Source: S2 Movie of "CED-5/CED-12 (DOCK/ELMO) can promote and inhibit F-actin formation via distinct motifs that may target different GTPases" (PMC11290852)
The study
The authors image living C. elegans embryos at 23°C by spinning disk confocal microscopy and test what CED-5 and CED-12 do to F-actin and cell movement in the embryonic epidermis. These two proteins form a two-part activator of the GTPase CED-10/Rac1, known from the engulfment of dying cells. The process studied is ventral enclosure, the collective migration by which epidermal cells normally come to surround the embryo.

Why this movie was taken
To compare embryos of one genotype. Two embryos, one above the other, both carry ced-12(n3261), a null or strong loss-of-function allele. There is no wild-type control in the field. LifeAct::mCherry, driven by the lin-26 promoter, marks F-actin in the epidermis only; other tissues are unlabelled. The colours look like the ImageJ Fire scale used in the companion movie (dark purple low, yellow-white high). Orientation, frame interval and scale are not stated for this movie; 16 frames, no printed clock.

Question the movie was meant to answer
How do the epidermal cells, their edges and their F-actin behave over time in each embryo, and do the two embryos differ in shape or behaviour?

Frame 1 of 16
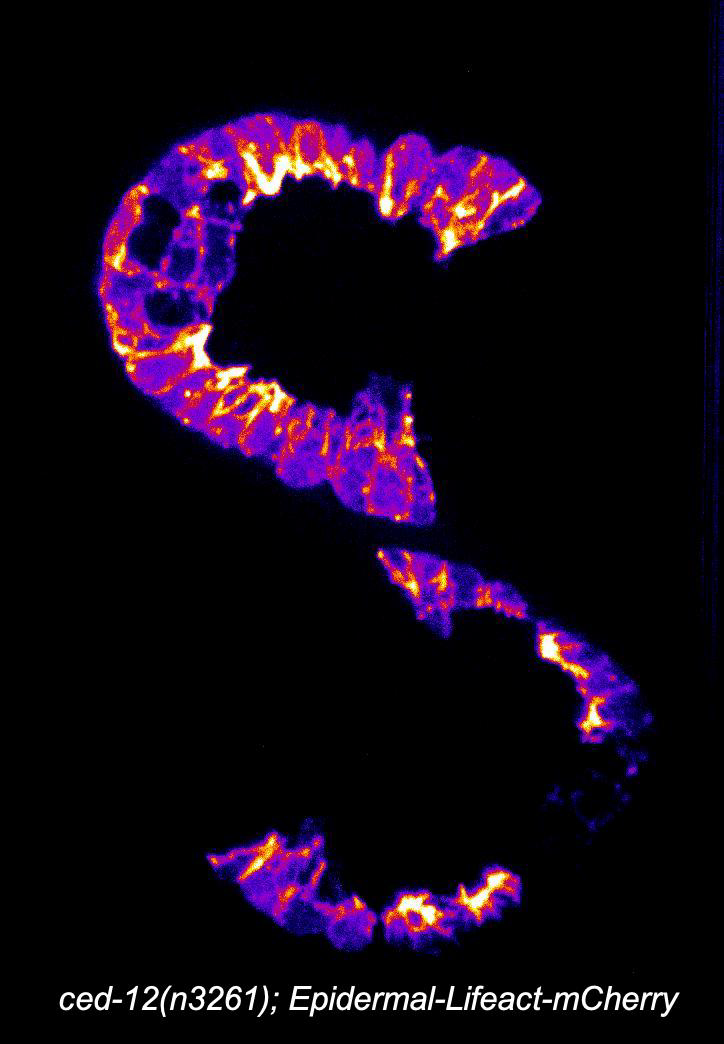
Two ced-12 mutant embryos are at an open stage of ventral enclosure: in each, the epidermis forms two opposed flanks around a wide area it has not covered. That area is dark because the underlying cells, probably mostly neuroblasts and other internal tissue, lack the lin-26-driven LifeAct.

In wild-type embryos, epidermal cells from both sides extend actin-rich protrusions over the neuroblasts, meet at the ventral midline and form junctions. CED-10/Rac drives this by activating WAVE and, through it, Arp2/3-branched actin. CED-5 and CED-12 together activate Rac, so this movie asks how epidermal edges behave when CED-12 is missing.

The mutant cells still assemble F-actin. In the upper embryo LifeAct is strongest in patches along the margins facing the gap and weaker along cell-cell borders, so the free edges are already polarized, though unevenly. Its flanks are joined around one end, probably the posterior, where several rounded areas exclude label; these could be unlabelled cells or gaps in the sheet.

The lower embryo faces the opposite way, and its band is thinner and broken, nearly unlabelled at the curved end. This may reflect a misshapen epidermis, but tilt, focal plane or uneven expression could also explain it. One frame cannot show whether either margin is advancing.

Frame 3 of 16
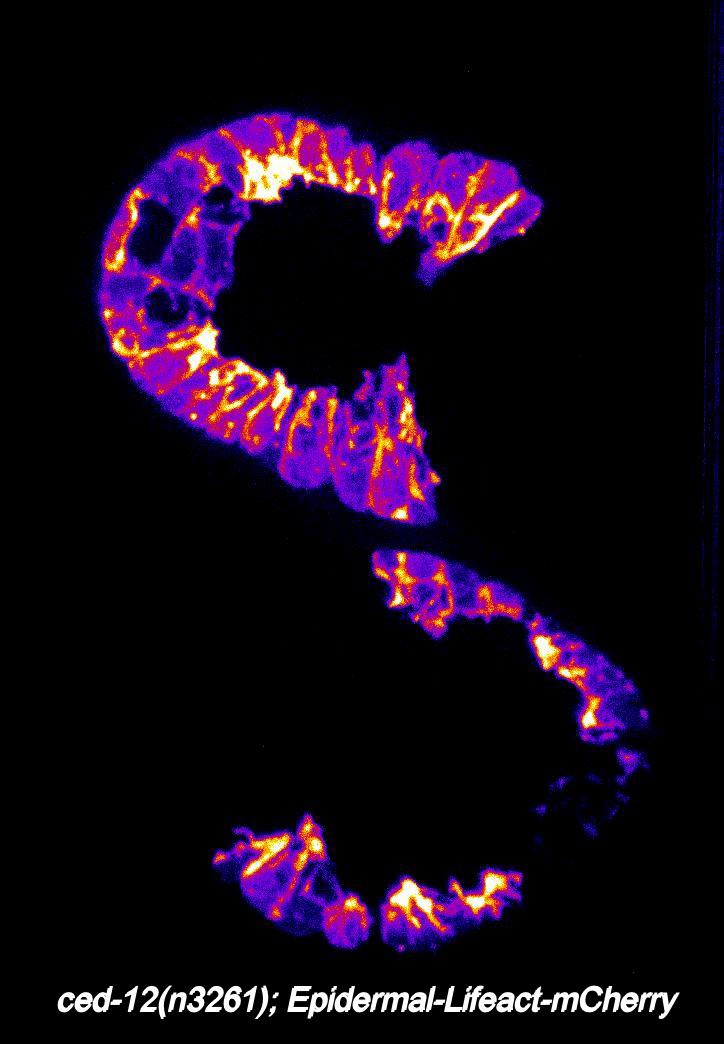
The upper embryo's epidermis is migrating, fastest at the open end. Cells there, in the position of the leading cells, push tapered protrusions from both flanks toward each other and cut the gap between their tips by about a third, and the neighbouring cell on the upper flank also extends inward. The margin deeper in the pocket advances too, more slowly: the uncovered area there falls by about a tenth. Loss of CED-12 therefore does not abolish protrusion. That fits other work: *ced-10* or *wve-1* mutants fail to migrate, with little actin at the front, whereas loss of CED-5/CED-12 raises F-actin and has only weakly penetrant effects (PMC13072950). Without a wild type, this movie cannot say whether the advance is slow or fast.

F-actin is not simply highest where the edge moves. Deep on the upper flank, a V-shaped marginal accumulation broadens into a dense patch with little advance, whereas the protruding tip at the open end is dim, with strong LifeAct behind it. Wild-type leading cells also enrich F-actin most about 2 µm behind the front (PMC3410845), so the dim tip need not be a defect; the patch may be contractile.

The lower embryo closes more slowly: one flank's faint projection brightens into a peak, a thin process appears at its outer end, and the flanks come about 8% closer but stay far apart.

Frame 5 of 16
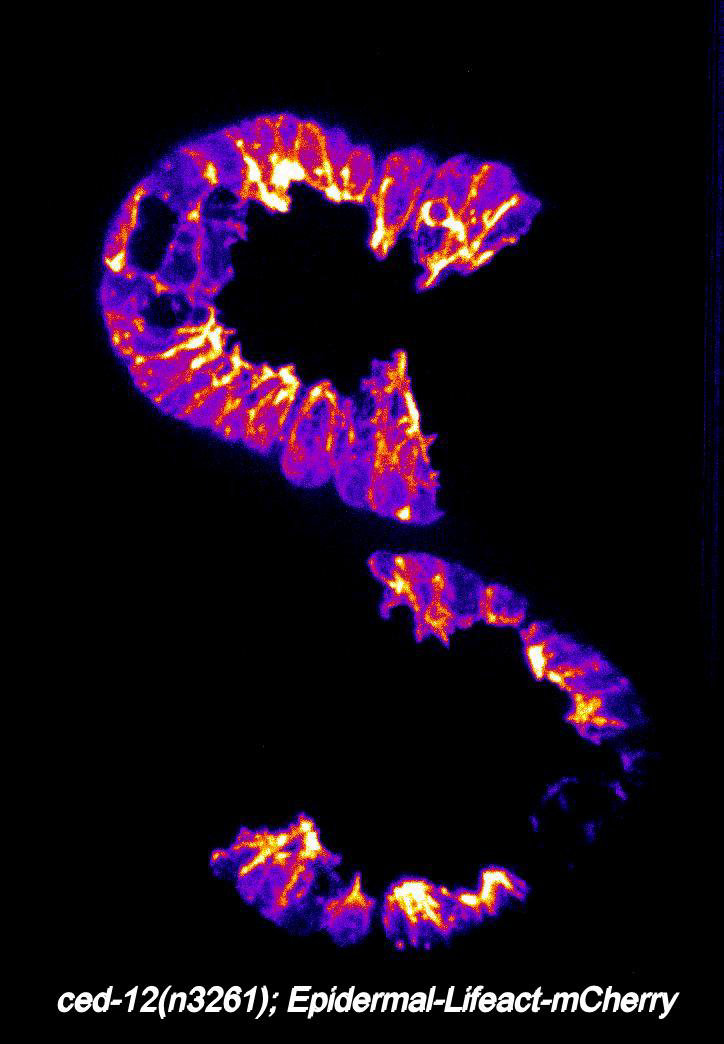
The mutant epidermis keeps closing while it rearranges its actin. In the upper embryo, the gap between the two leading tips at the open end falls by roughly another quarter, the neighbouring tip on the upper flank extends farther inward, and the uncovered pocket shrinks by about a tenth, mostly because the lower flank advances. The dim, lobed tip on the upper flank becomes a narrow point filled with F-actin. This fits a thin protrusion being consolidated into a bundle, though movement through the focal plane could contribute. A faint ring in the cells behind it also brightens; it may be actin around a vesicle or a small cell profile.

The dense patch deep on the upper flank shrinks and splits into separate strands while the margin beside it advances very little. It was therefore a turning-over assembly rather than a fixed deposit, so actin disassembly still works without CED-12.

In the lower embryo, one flank sprouts several pointed projections, and on the other a rounded cell raises an F-actin-rich peak. These edges are active and the flanks come about 5% closer, so closure there is slow rather than absent.

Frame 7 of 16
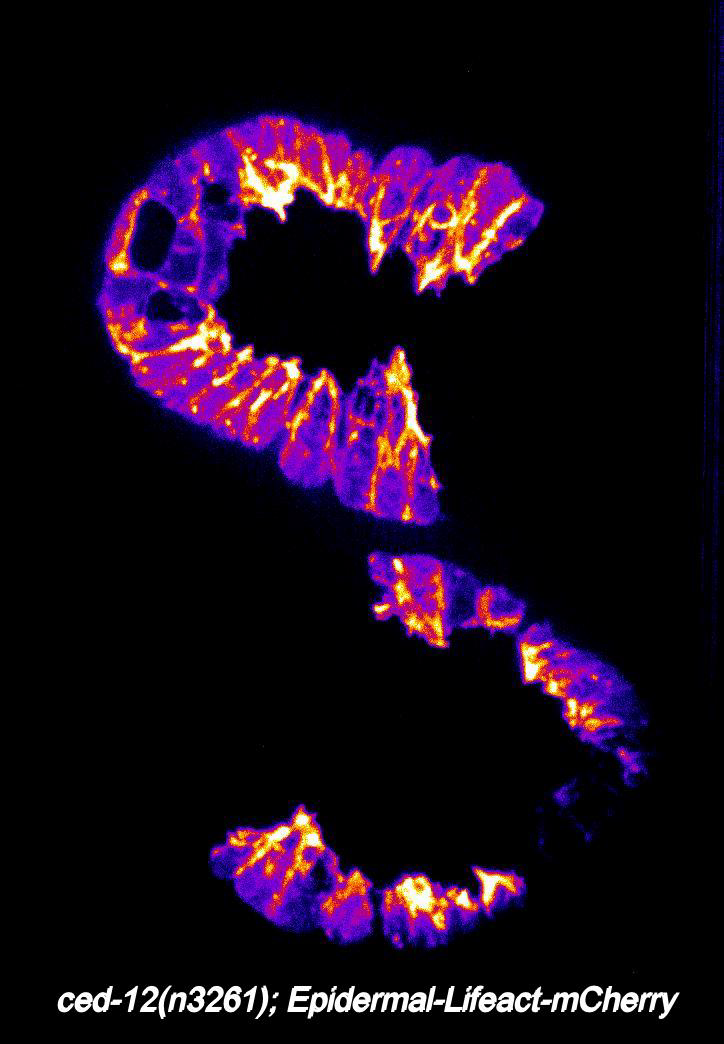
The upper embryo's two leading cells slow down while the rest of the pocket keeps closing. Their tips come only about a tenth nearer, although the one on the upper flank thickens with F-actin. The neighbouring tip, slightly deeper, lengthens more than the leading tip does and sharpens, the clefts on either side of its cell become shallower, and the uncovered pocket shrinks by another tenth. Advance has therefore shifted to cells behind the leaders, which suggests that the sheet moves as a collective. Those cells may also be tightening side-to-side contacts, but a focal shift could fill the clefts too.

The split patch on the upper flank re-forms as one dense mass, then opens into a fork with a short spike at the margin. Assembly and disassembly therefore repeat at the same site with little local advance, possibly because this actin is contractile. The ring nearer the open end, brightest at frame 6, dims but is still clear.

In the lower embryo, one flank's projections merge into fewer, F-actin-rich points, while the rounded cell's peak on the other flank flattens as the tall peak beside it rises slightly. Individual protrusions are replaced rather than built upon, yet the flanks edge a few percent closer.

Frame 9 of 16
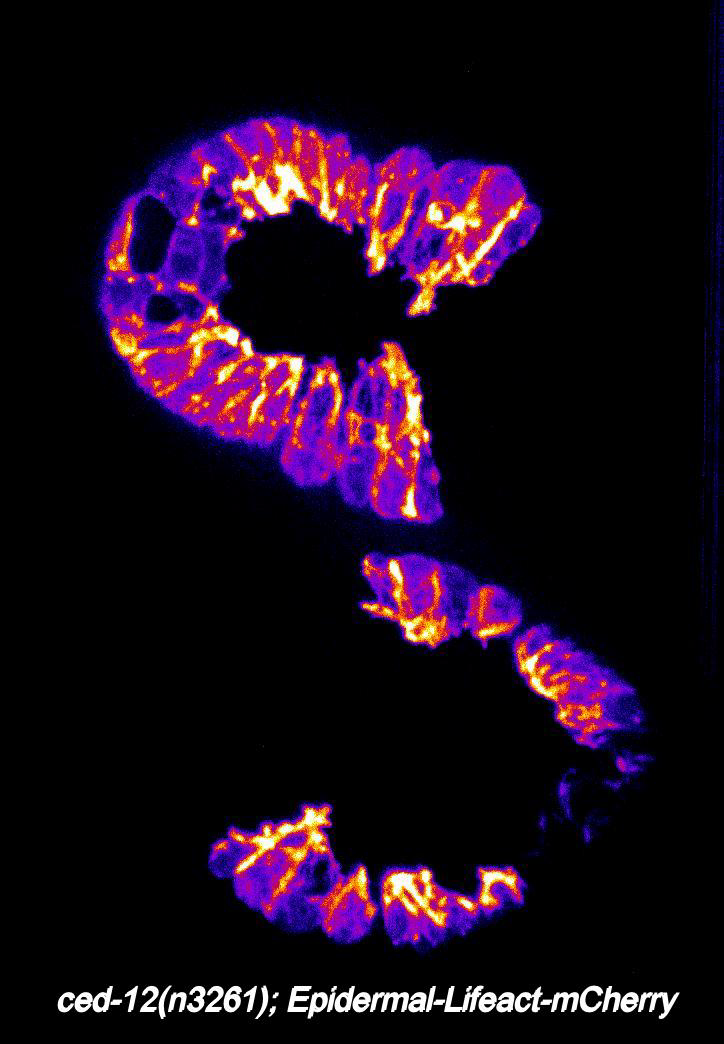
The upper embryo's leading cells speed up again: the gap between the two foremost tips at the open end falls by about half. Most of the advance comes from the upper flank, where the marginal cell sends out a narrow, F-actin-rich process; the opposing tip broadens and advances less. They have not touched. So, without CED-12, these cells can still sustain a directed protrusion, using branched actin, bundled filaments or both.

The fastest advance is local, since the neighbouring tip now hardly moves, but the pocket as a whole narrows by another tenth. The dense patch deeper in the pocket loses its spike and becomes compact again while its margin creeps inward, so its remodelling goes along with slow closure, whether or not it drives it. The ring behind the upper tip now gives way to bright foci, so it was transient.

In the lower embryo, a thin process lengthens at the outer end of one flank, while the other flank's tall peak rises and then bends sideways along its margin. Neither process points straight across the opening, yet the flanks come about 9% closer, so the whole edge is advancing and not only its spikes.

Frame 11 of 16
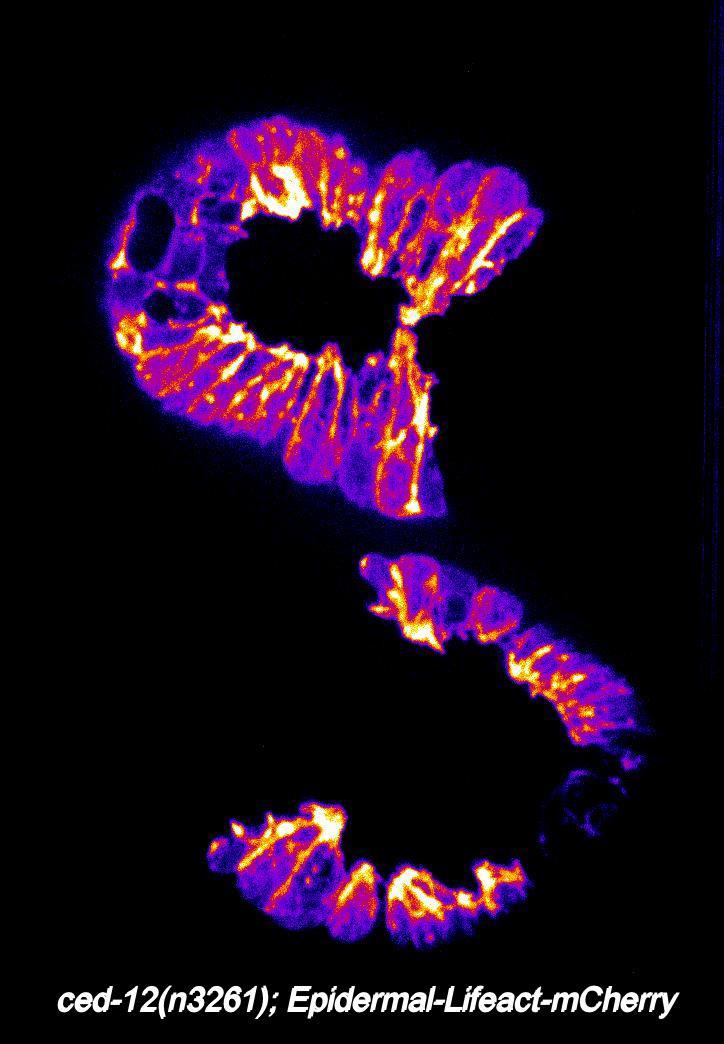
The upper embryo's leading cells close on each other until their tips touch or nearly touch, turning the open end of the pocket into an almost enclosed hole. Both cells now contribute about equally: both tips lengthen, and the lower one also veers sideways toward its partner, which suggests guided pairing rather than random outgrowth. So CED-12 is not strictly needed to bring opposing edges together here. A bright F-actin focus marks the upper tip at the meeting point. In wild-type embryos, cadherin-catenin junctions form on contact, but LifeAct alone cannot show adhesion, and a thin dark line still separates these cells.

Advance also continues behind them: one cell farther back on the lower flank stretches inward, the cleft behind the upper leading tip partly fills, and the uncovered pocket shrinks by about another tenth. The dense patch deeper in the pocket reshapes into a curved band with almost no movement of its own margin, so other cells are doing this closing.

In the lower embryo, the thin outer process retracts, a short inward spike appears, and the opposite peak briefly hooks, then thickens. Its gap hardly changes over this interval and the flanks remain far apart, so the two mutants increasingly differ.

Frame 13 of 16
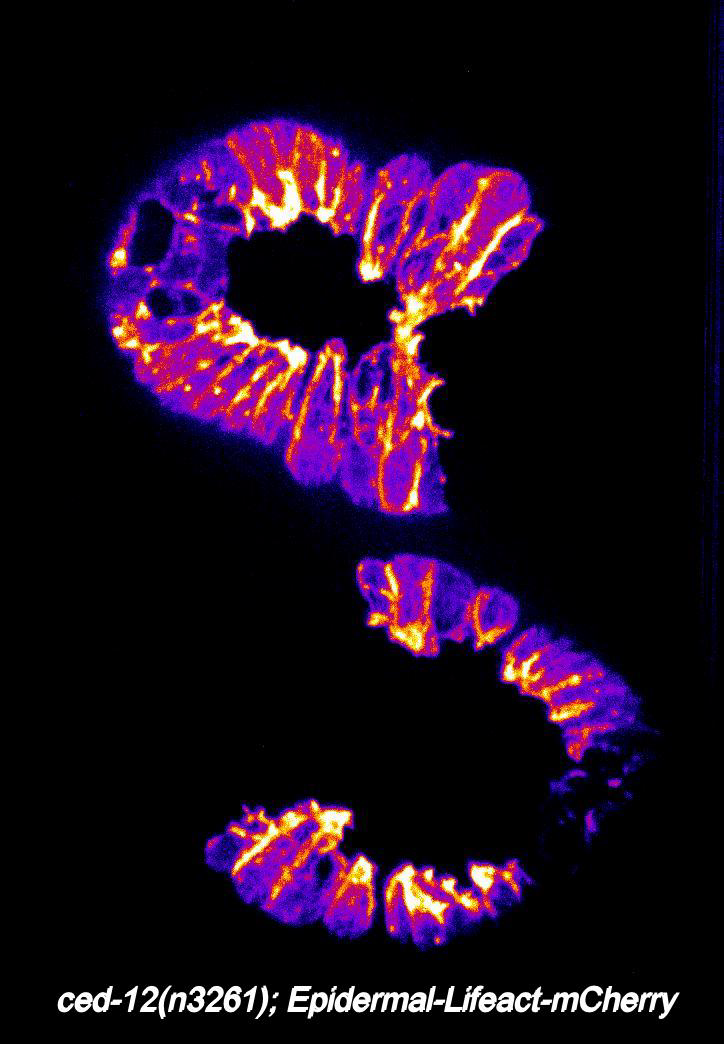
The upper mutant's leading cells now appear to meet and hold. The thin dark line between their tips disappears first, leaving a continuous F-actin bridge that then thickens and brightens while staying in place. This fits cells forming a contact and gathering actin there, as nascent cadherin junctions do in wild type, though overlapping tips would look similar. CED-12 is therefore not strictly required for this first pairing.

No second pair has met beside the bridge, but the pocket keeps shrinking, again by about a tenth. On the upper flank, the neighbouring tip stays F-actin-rich and advances only slightly, while the cell behind the lower leading tip rounds up and fills its cleft. The deep patch separates into prongs as its margin steps inward, its clearest advance so far. In normal enclosure the leading cells reach the midline first and the pocket cells close later by a purse-string-like constriction (PMC7710025), so a bridge with an open pocket behind it is the expected order. Both leading cells also sprout thin spikes on their outward-facing sides, so their other free edges are still active.

In the lower embryo, the tall peak collapses into a broad edge with small spikes, and the rounded cell on the opposite flank gains marginal F-actin. The gap narrows a few percent but stays wide, so the two embryos differ in progress despite sharing a genotype.

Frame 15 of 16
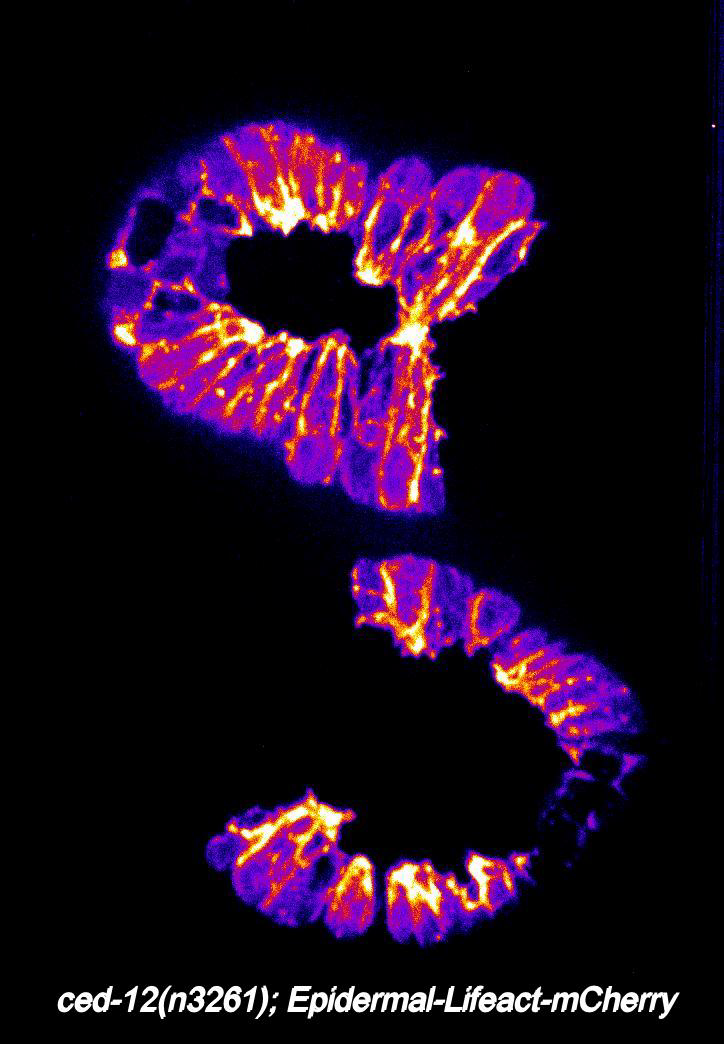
The first pair of leading cells in the upper mutant strengthens its contact, and the case for real adhesion gains support. The ragged F-actin bridge condenses into one short, intense node, and actin cables in both cells line up on it. The lower cell straightens, with parallel cables along its length. This fits a junction coupled to the cytoskeleton and pulled from both sides, although LifeAct measures neither tension nor cadherin. The lower cell's long outward spikes shrink to stubs, so protrusion on that side is lower for now.

No further pair meets, but the hole behind the node goes on shrinking by about a tenth. The cleft behind the lower leading cell shallows, the neighbouring upper tip broadens and creeps toward the midline, and the lower flank moves inward. The deep patch's prongs regather into a wedge without drawing its own margin in, so F-actin density there is still a poor guide to where the edge moves.

In the lower embryo, one flank raises a pointed spike, and the gap narrows only slightly and stays wide. The faint cell outlines around dark areas at its curved end, traceable in fragments since the start, are now somewhat brighter, so that region holds dim or out-of-focus epidermis rather than being simply empty.

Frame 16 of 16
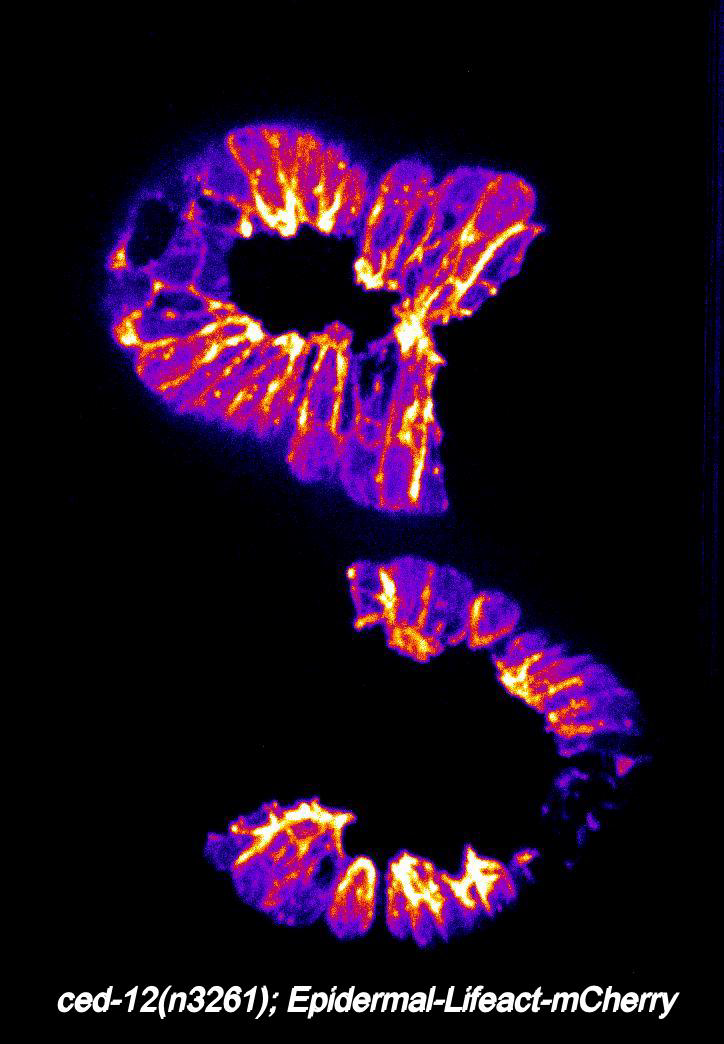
The upper embryo's contact persists to the end of the movie and remains the only one between opposite flanks. The F-actin node stays intense and in place while the cables around it remodel: one strengthens along the upper cell's outer side, whereas the lower cell's straight cables become patchier. A stable contact fed by turning-over actin fits a maturing junction, though the cable changes weaken the case for steady pulling. A pointed spike also appears beside the node on the lower cell's outer side, so contact has not ended protrusion at free edges.

Deeper in the pocket, the wedge splits into prongs again and its margin moves slightly inward. The uncovered area there has fallen by more than half since the start, through steady inward movement of both flanks, so closure is spread over many cells even though only one pair has met. In the lower embryo, the pointed spike flattens into a broad edge while a neighbouring cell raises a branched peak, and the gap stays wide.

Both mutants therefore make dynamic F-actin and both narrow their gap, but only one achieves a lasting contact. The lower embryo's gap is still wider than the upper embryo's was at the start, so it may simply be younger; tilt or variable penetrance could also explain the difference. Without wild type the movie cannot isolate CED-12's contribution.

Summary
During ventral enclosure, epidermal cells extend F-actin over neuroblasts until opposing edges meet: leading cells first, then the pocket cells by a purse-string-like constriction (PMC7710025). Rac, WAVE and Arp2/3 drive the protrusion. CED-5/CED-12 helps activate Rac, but also affects RHO-1 and CDC-42, and its loss raises F-actin (PMC13072950). In these *ced-12* mutants, the epidermis builds and remodels F-actin and advances.

In the upper embryo, the leading tips' gap falls by about a third by frame 3 and by about half by frame 5, slows to frame 7, halves again by frame 9 and is almost gone at frame 11. An F-actin bridge joins them from frame 12, condenses by frame 15 and persists at 16. Only this pair makes an evident contact. Behind it the pocket shrinks steadily, losing roughly half its uncovered area between frames 1 and 16 as both flanks move inward.

The lower embryo's cells repeatedly form and replace spikes. Its gap narrows by about 30% but stays wide. Tilt or focal drift could contribute.

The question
The movie answers this partly. It shows active edges, changing F-actin and inward movement in both mutants, with different outcomes by the last frame. The upper embryo's leading cells protrude toward each other (frames 1–11) and form a lasting bridge (12–16), while its deeper margin closes in slowly. The lower embryo's epidermis looks thinner and discontinuous, and its flanks are still farther apart at frame 16 than the upper embryo's leading tips were at frame 1.

That suggests an earlier stage as one simple explanation; variable penetrance, orientation or reporter expression remain open. Without wild type or a time scale, this movie cannot show whether F-actin levels or speeds are abnormal, nor whether enclosure ultimately succeeds. The companion movie helps: the authors title it as showing elevated F-actin and faster enclosure in *ced-12* mutants, and there the null embryo's leading cells join before the control's do. That control starts with a wider gap and closes quickly once it begins, so one pair of embryos does not settle the speed.

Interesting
1. F-actin repeatedly reshapes at one deep site on the upper flank (frames 1–16) while its margin creeps inward. The companion movie's control also has bright F-actin patches deep on its flanks, so the site itself is probably not a mutant feature. Myosin gathers as puncta at the front of wild-type pocket cells (PMC7710025), so this could be the start of the purse-string. I am confident of the recurrence, but not of the mechanism. Imaging myosin and Arp2/3 with LifeAct, with laser cuts and a wild-type control, would test it.

2. Actin cables line up on the node after the leading cells meet (frames 13–16), so contact may organize the cytoskeleton behind it. I am fairly sure of the alignment, less so of adhesion or tension. HMR-1/cadherin imaging would test for a junction, and cutting the cables and measuring recoil would test tension.

3. Of the rounded label-poor areas at the upper embryo's joined end, the lower one shrinks steadily to a small fraction of its starting size, while the largest hardly changes through frame 15. They might be unlabelled cells being covered, closing gaps or, more speculatively, uncleared corpses. The unequal change argues against one uniform focus shift, but my confidence is low. Z-stacks with membrane, nuclear and corpse markers would distinguish these.

